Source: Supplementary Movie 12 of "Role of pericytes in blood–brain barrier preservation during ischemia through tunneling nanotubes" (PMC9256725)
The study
The authors co-culture human brain astrocytes with human brain pericytes or endothelial cells. They ask whether the cells form tunneling nanotubes (thin, straight, F-actin-containing membrane bridges held off the substrate) and whether mitochondria pass between cells, in normal conditions and after ischemia-like stress.

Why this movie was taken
It is one of the drug-treated movies in the oxygen-glucose deprivation set. Astrocytes, membrane-stained with CellMask Orange (shown blue; the dye is internalised into vesicles over time), were kept 24 h in 2% oxygen without glucose or serum. They were then returned to complete medium with unstressed pericytes, whose mitochondria carry MitoTracker Deep Red (red), plus 200 nM cytochalasin D, which depolymerises F-actin. Live widefield time-lapse; the grey layer appears to be transmitted light. Single panel, 61 frames. Frame interval, exact time in co-culture and scale are not given.

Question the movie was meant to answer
With F-actin disrupted, what connections, if any, form between the cells, and do red-labelled mitochondria move between them?

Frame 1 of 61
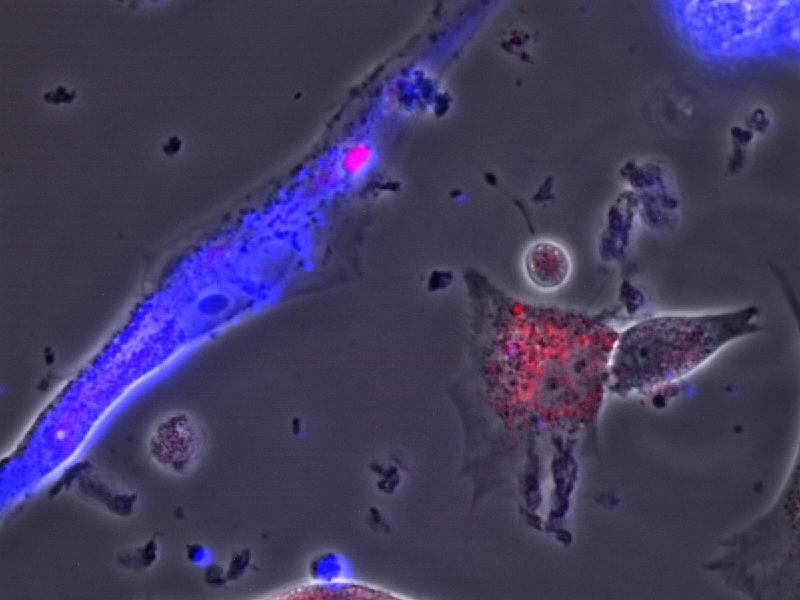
The system is a pair of blood-brain barrier partners. Pericytes and astrocytes support the vessel wall, and in culture they can be joined by tunneling nanotubes, thin F-actin bridges held above the substrate that may carry mitochondria to a stressed neighbour. Here the astrocytes have come through oxygen-glucose deprivation and the pericytes are healthy donors. Cytochalasin D caps actin filament ends and blocks their growth, so the test is whether connection and transfer survive without normal F-actin.

At the start, a long CellMask-labelled astrocyte is still attached and spread, with dye throughout its body and in vesicles. A broad pericyte holds abundant MitoTracker-positive mitochondria, mostly as puncta around a clear nucleus; the punctate form could reflect fragmentation, but one frame cannot show that. This pericyte abuts a smaller, weakly MitoTracker-positive cell along a broad border, which is ordinary cell contact rather than a nanotube. A rounded MitoTracker-positive cell nearby is probably poorly attached or dying, and at the edge of the field a round CellMask-positive fragment sits against another MitoTracker-positive cell, so astrocyte material can already touch donors without a tube.

No bridge is visible between the astrocyte and the pericyte. The astrocyte already carries one large, intense MitoTracker-positive body and a faint, diffuse signal in the same channel along its body. Both were there before filming, so they are not evidence of transfer during it; the large body, far bigger than a single mitochondrion, may be engulfed or overlying cell material, and the faint signal may be earlier uptake, leaked dye or spectral overlap.

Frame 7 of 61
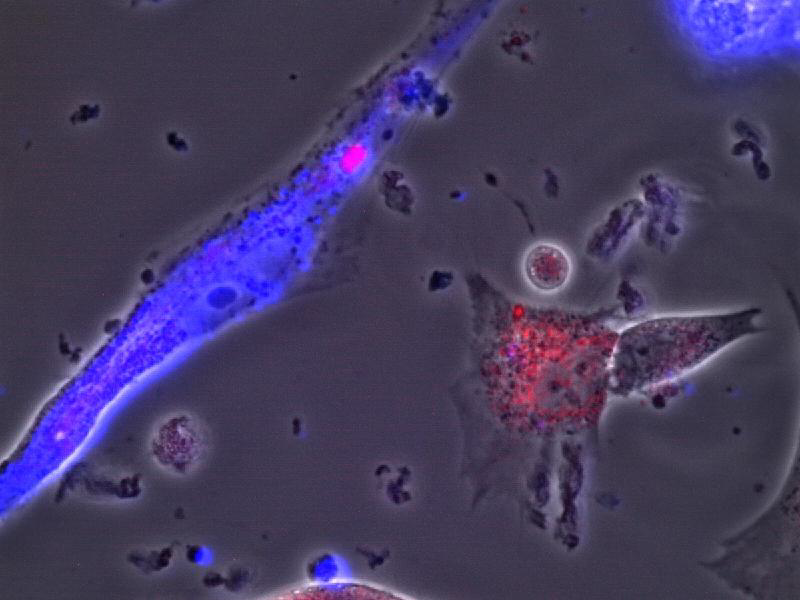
The astrocyte is drawing in its thin margins while the pericyte holds its footprint, and still nothing connects them. The flat sheet flanking the astrocyte's body thins into faint streaks and a sharper body edge forms behind it. With cytochalasin D blocking filament growth, protrusion probably cannot balance retraction, although incomplete recovery from deprivation could look the same. A small dark oval inside shifts a short way along the cell; it is probably a dense inclusion or vacuole, because a larger, paler, smooth oval nearby looks more like the nucleus.

Inside the pericyte, MitoTracker-positive mitochondria rearrange, gathering beside the nucleus and leaving the nuclear area clearer. This is internal redistribution, and since long-range mitochondrial transport in animal cells relies largely on microtubules, it could continue with F-actin disrupted.

The large MitoTracker-positive body stays in the astrocyte, shifting only slightly, with no visible new arrivals. A short strand near the rounded cell does not reach the astrocyte, and the fragments drifting between cells are unattached, so neither is a bridge.

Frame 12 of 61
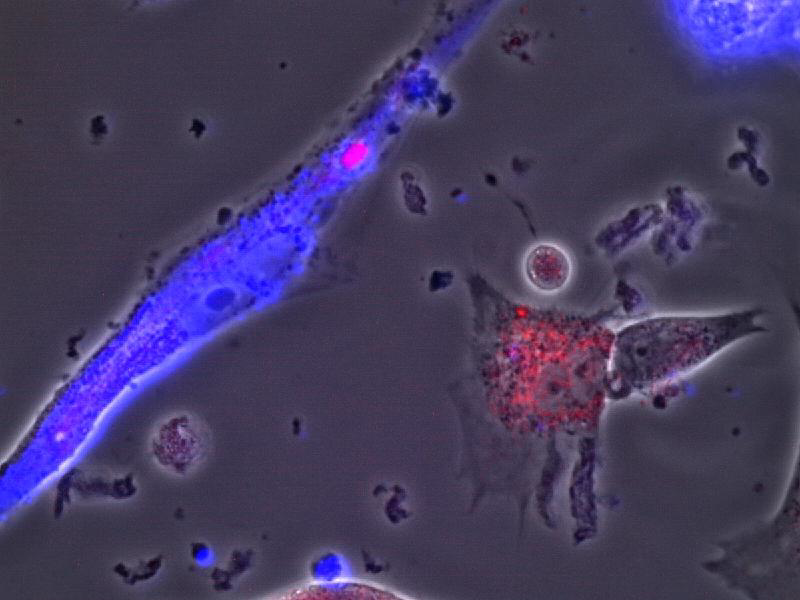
The cells have largely settled, and the clearest activity is at the pericyte's contact with its smaller neighbour. A round, clear-centred swelling enlarges at one end of that border over several frames. It is probably a membrane bleb, where cytochalasin D has weakened the cortical actin that normally holds the membrane in, though a fluid-filled vacuole would look similar. It is not a tube, and no MitoTracker signal visibly enters it.

The astrocyte's retraction has slowed: its faint lateral streaks persist and the dark oval structure barely moves, so the earlier shift was not sustained. Its large MitoTracker-positive body stays put, with no visible new arrivals.

The pericyte's mitochondria keep jostling around the nucleus without leaving the cell. A small CellMask-positive spot already inside its outline may be astrocyte debris it took up, or dye released into the medium, and needs no nanotube. The gap between astrocyte and pericyte remains unbridged.

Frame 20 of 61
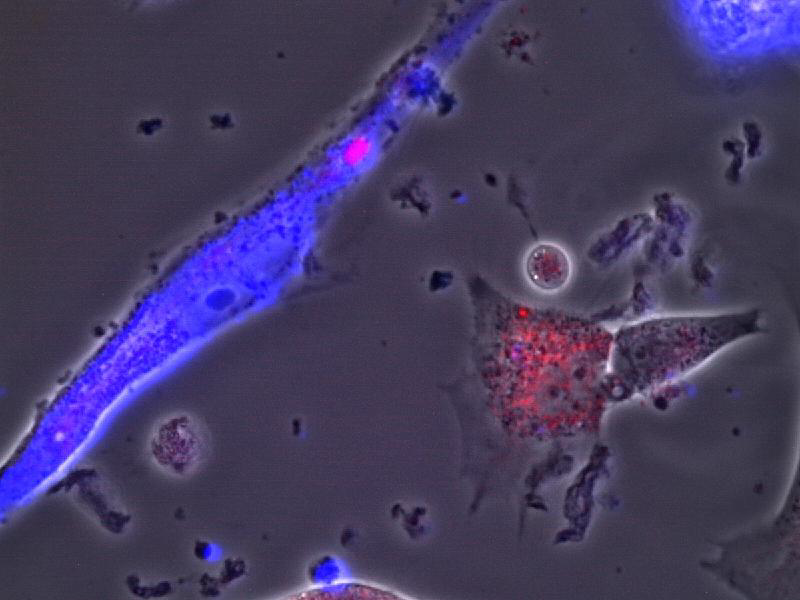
The co-culture is changing only slowly, with no sign of either cell building a bridge. The astrocyte keeps its elongated shape and faint side streaks, but its narrow arm creeps outward, away from the cell body, carrying the large MitoTracker-positive body with it. Residual contractility or cytoplasmic flow could pull the arm's contents along while the opposite end of the cell stays still. The pericyte's thin skirt stays anchored at pointed tips with inward-curving edges between them, as expected of a sheet under tension held at a few adhesions, while its nucleus edges slightly away from the astrocyte. Cytochalasin D at this dose has therefore not collapsed the cells; remaining actin, adhesions and microtubules probably support them.

The swelling at the pericyte's border with its neighbour persists as a clear-centred ring without obvious further growth. Such persistence is more like a vacuole or a stalled bleb than a bleb that swells and retracts within a normal cycle, though the unknown frame interval limits this reading.

The rounded cell's strand keeps its form and its end bead stays fixed in place, so it is probably a retraction fibre attached to the substrate. A drifting fragment passes it, but the strand still stops short of the astrocyte. MitoTracker-positive mitochondria shuffle within the pericyte, and no transfer is visible.

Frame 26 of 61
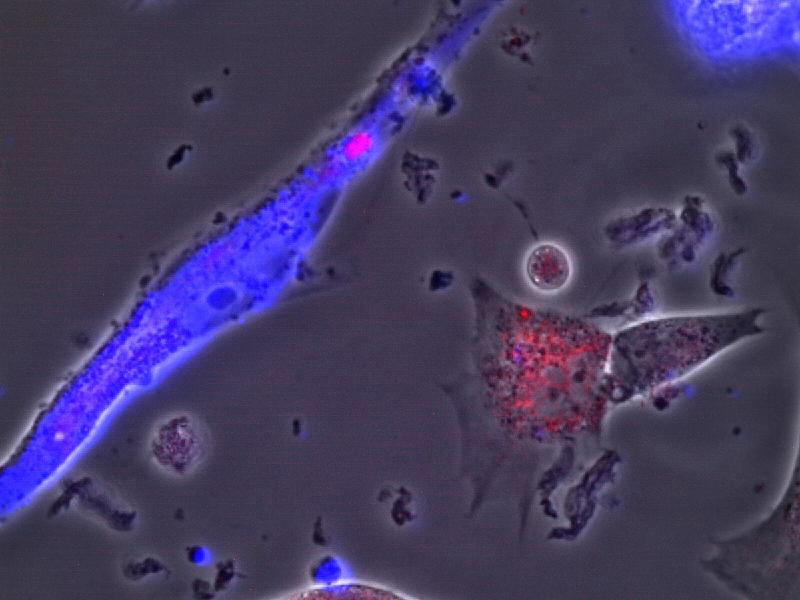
The astrocyte's surface is starting to deform along the flank facing the pericyte, while neither partner extends toward the other. Where its body meets the narrow arm, a thin, weakly labelled margin sharpens into a lens-shaped pocket beside the body. Farther along the same flank, toward the cell's other end, the smooth edge dents into a shallow notch. Local surface failure of this kind fits a cortex weakened by cytochalasin D, although damage from deprivation could do the same, and neither site sends out a process.

The rounded cell's strand is the thing that most resembles a connection. Its base and end bead both hold their places, and the loose clump that changes position around it is passing debris. A strand fixed at both ends could in principle be a bridge, but its far end sits on a bead on the substrate, well short of the astrocyte, so a retraction fibre is more likely. The rounded cell itself has not spread, consistent with poor attachment.

The large MitoTracker-positive body continues to creep along the astrocyte's arm. The clear-centred ring at the pericyte's border persists. The pericyte's mitochondria regroup internally, with no visible export. Such quiet fits impaired actin-driven protrusion, but without an untreated comparison it cannot be attributed to cytochalasin D alone.

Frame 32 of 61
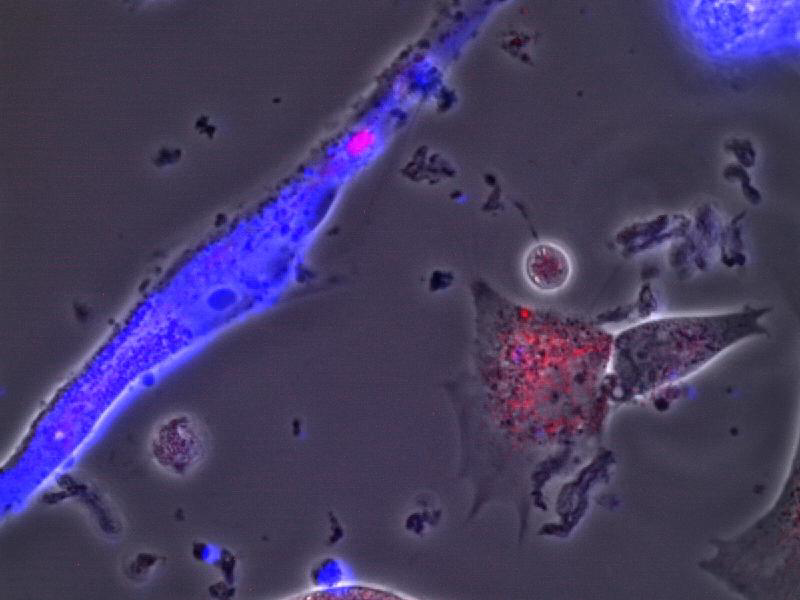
The astrocyte is still reshaping its edge rather than building outward. At the junction of body and arm, the weakly labelled pocket fills out and takes on a smooth, slightly convex, sharply bounded edge. Farther along the flank facing the pericyte, the notch rounds up into a small CellMask-positive bud set into the edge. This is probably a bleb, as might form where cortical actin is weakened, or a small vacuole at the surface. It does not lengthen, so it is not a nanotube starting to grow.

The swelling at the pericyte's border remains a distinct, clear-centred ring, and its persistence favours a vacuole or a stalled bleb. The smaller neighbour's forked tip makes only slight adjustments, suggesting that residual edge movement survives cytochalasin D without sustained extension.

The pericyte's MitoTracker-positive mitochondria continue to rearrange locally. The astrocyte's large labelled body has now crept more than half its own width along the arm since filming began, moving with the surrounding arm rather than travelling through it. The rounded cell's strand stays fixed and short of the astrocyte, so there is no visible route or transfer between the partners.

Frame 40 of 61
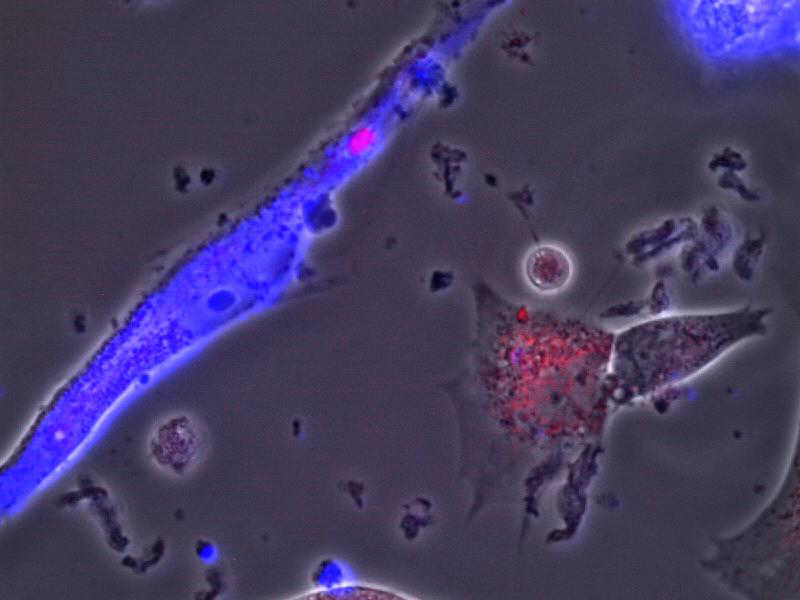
The astrocyte's weakly labelled margin facing the pericyte is rounding up instead of extending. It gathers gradually at first, then over the last few frames becomes a compact, lobed bulge pushing out from the flank. This is probably blebbing or membrane collapsing onto a retracting edge, where actin too weak to support a thin sheet lets pressure and tension shape the surface. Lingering damage from deprivation could do the same. The bulge is short and blunt, with open space between it and the pericyte, so it is not a nanotube. The smaller bud farther along the same flank persists without lengthening.

The pericyte's edge beside the rounded cell shows a thin, straight fibre pointing away from the astrocyte. It has become easier to see as debris drifts off it and the edge recedes, so it is probably a retraction fibre left on the substrate; no MitoTracker signal is visible in it, and its far end runs under debris without reaching a visible cell.

The clear-centred ring at the pericyte's border stays about the same size, further favouring a stable vacuole or stalled bleb. The pericyte's MitoTracker-positive mitochondria shuffle locally, and the astrocyte's large labelled body remains in its arm. Surface remodelling therefore continues, but no transfer is visible.

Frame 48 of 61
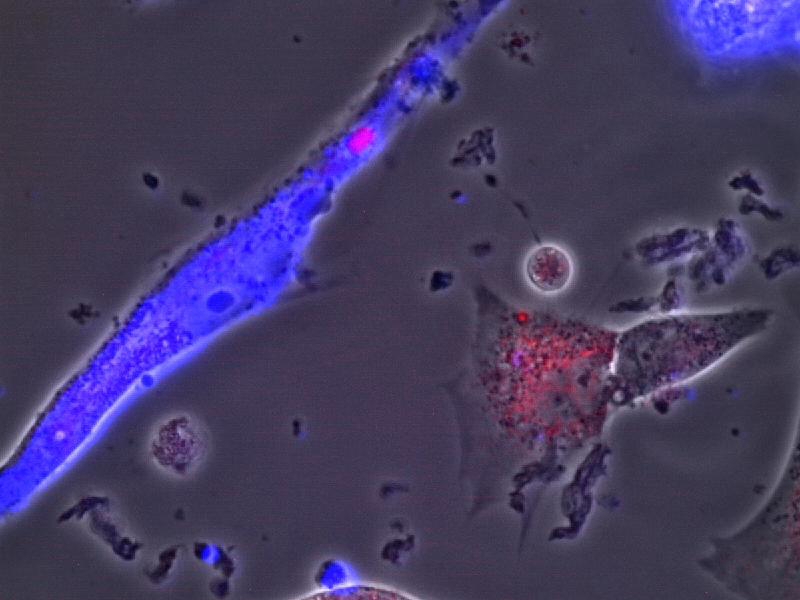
The astrocyte is taking its bulge back in. The lobed swelling on the flank facing the pericyte stays prominent at first, then flattens over the last few frames into a low, CellMask-positive contour along the body. In other cells, blebs are thought to retract when an actin cortex re-forms beneath the membrane and myosin contracts it [PMC4632591], so enough contractile actin may survive this dose of cytochalasin D. The bulge could instead have folded against or over the body. Either way, it was a transient surface deformation rather than an early nanotube, while the smaller bud persists.

The pericyte's smaller neighbour narrows its forked tip to a single point, probably by withdrawing a small adhesion. The rounded cell's strand keeps its beads in the same places, and the loose fragment that had been beside it drifts away, so the strand neither grows nor reaches the astrocyte.

The pericyte's MitoTracker-positive mitochondria shuffle around a clear nucleus, and the cell body keeps edging away from the astrocyte. The astrocyte's large labelled body has almost stopped moving, and no transfer is visible.

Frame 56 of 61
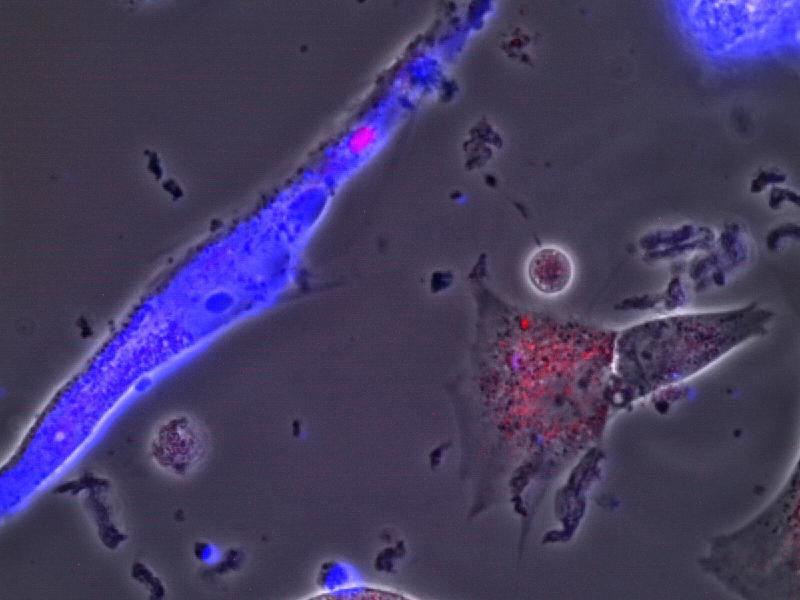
The astrocyte is remodelling locally again, where the earlier bulge flattened beside its narrow arm. A smooth, granule-free oval there enlarges and sharpens over several frames until it slightly bows out the flank facing the pericyte. Because it is dark in transmitted light and lies at the bulge's site, it is probably a broad, cytoplasm-filled bleb or the old bulge folded against the body; a vacuole or a compartment moving into focus could look similar. Between the oval and the nuclear region, a second, small round swelling appears early in this interval and fades before its end, while the bud farther along the flank persists. None of these produces a thin process.

The pericyte's smaller neighbour splays its single tip back into several short points, so the earlier narrowing was reversible. Some actin-dependent edge activity therefore probably survives this dose of cytochalasin D, but it gives no sustained extension.

A drifting fragment tumbles past the pericyte's upper pointed tip without settling; it is debris, not outgrowth. MitoTracker-positive mitochondria still shuffle within the pericyte, the astrocyte's large labelled body stays in its arm, and the gap between the two remains unbridged.

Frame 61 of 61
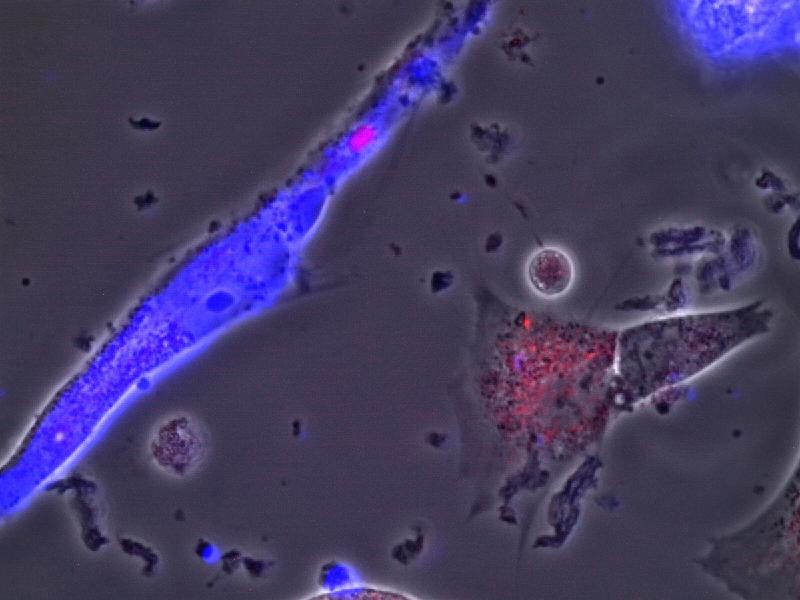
The co-culture ends with both cells attached, active inside and unconnected. The astrocyte's oval beside its narrow arm persists and still bows the flank outward, so it outlasts the earlier bulge; a stalled bleb, a folded bulge or a vacuole all remain possible. The small round bud farther along the flank also persists. The fragment near the pericyte's upper tip drifts off without pulling out a membrane thread.

The pericyte's MitoTracker-positive mitochondria keep shifting locally. Over the whole movie its nucleus and mitochondria have crept about a fifth of a nuclear width away from the astrocyte, carrying the border swelling along, so slow whole-cell movement survives the drug although outgrowth toward the astrocyte does not. The astrocyte's large labelled body, present from the start, lies farther out along the arm than it began. The rounded cell's strand still ends on its substrate bead, and the thin fibres at the astrocyte's side and the pericyte's edge reach no visible partner.

In this field, then, no nanotube or mitochondrial transfer between astrocyte and pericyte is visible. That fits a need for dynamic F-actin, but the movie alone cannot exclude poor recovery from deprivation, the wide cell spacing, or bridges too thin or out of focus for widefield imaging.

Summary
Pericytes and astrocytes support the blood-brain barrier, and nanotubes built around F-actin could let healthy pericytes send mitochondria to stressed astrocytes. Cytochalasin D tests this by blocking filament growth. Times are frame numbers, as no interval is given. The post-deprivation astrocyte drew in its thin lateral margins early (frames 1–12), leaving faint, free-ended streaks, but stayed attached and elongated. Its flank facing the pericyte then remodelled: a lens-shaped pocket formed beside the narrow arm and a notch farther along by frame 26, the notch became a small lasting bud by frame 32, the pocket became a blunt, lobed bulge by frame 40 and flattened by frame 48, a small round swelling came and went (about frames 49–54), and an oval, probably a broad bleb, folded bulge or vacuole, enlarged at the bulge's site by frame 56 and persisted to frame 61. Weakened cortical actin could explain this, as could ischemic damage. The astrocyte's arm contents crept outward, mostly before frame 33. The pericyte kept its tapered anchors and contact with its smaller neighbour, where a clear-centred swelling enlarged by frame 12 and persisted, while its nucleus and mitochondria crept about a fifth of a nuclear width away from the astrocyte. MitoTracker-positive mitochondria rearranged inside the pericyte throughout. Both cells were therefore active, but neither made a sustained extension toward the other.

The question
No nanotube between astrocyte and pericyte, and no passage of MitoTracker-positive mitochondria, is visible in any part of the movie. The clearest cell-cell connection is the broad pericyte–neighbour border, which showed no visible mitochondrial crossing. The rounded cell's strand stays fixed to a bead on the substrate, well short of the astrocyte, and a thin straight fibre at the pericyte's edge points away from the astrocyte; both are probably retraction fibres. The astrocyte's large MitoTracker-positive body and its faint diffuse signal were present from frame 1 and did not increase. The movie answers partly: it describes this field clearly and fits a need for F-actin, but cannot prove one. Another movie of the series (Supplementary Movie 10) shows a long, thin, CellMask-positive process linking cells, so a bridge of that calibre would have been seen here, but it is a different field and not a matched control. There are few cells and wide spacing, and widefield imaging could miss finer bridges. Transfer before filming also cannot be excluded.

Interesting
First, the astrocyte's large MitoTracker-positive body moves most of its own width outward along the arm, together with the surrounding arm material, and dims by about a fifth. The pericyte's mitochondrial signal falls by a similar fraction, so bleaching or dye loss is enough to explain the dimming and degradation need not be invoked. I am fairly confident of the movement, less so of its cause (arm contraction or cytoplasmic flow). Confocal sections, a lysosomal marker and genetically tagged pericyte mitochondria would show what the body is.

Second, the pericyte contains a CellMask-positive spot throughout. It may have taken up astrocyte debris, vesicles or released dye, so material could also pass in the reverse direction without nanotubes. I am fairly sure the spot lies within its outline, but not that it is internal. Confocal imaging, astrocytes carrying a genetically encoded membrane tag, and a conditioned-medium control would test this.

Third, the neighbour's tip narrows by frame 48 and splays again by frame 56, without net advance, while the pericyte slowly creeps. Some edge dynamics and movement probably survive this dose. Confidence is moderate for the changes, low for their cause. Live F-actin and adhesion markers, a dose series and drug washout would test it.

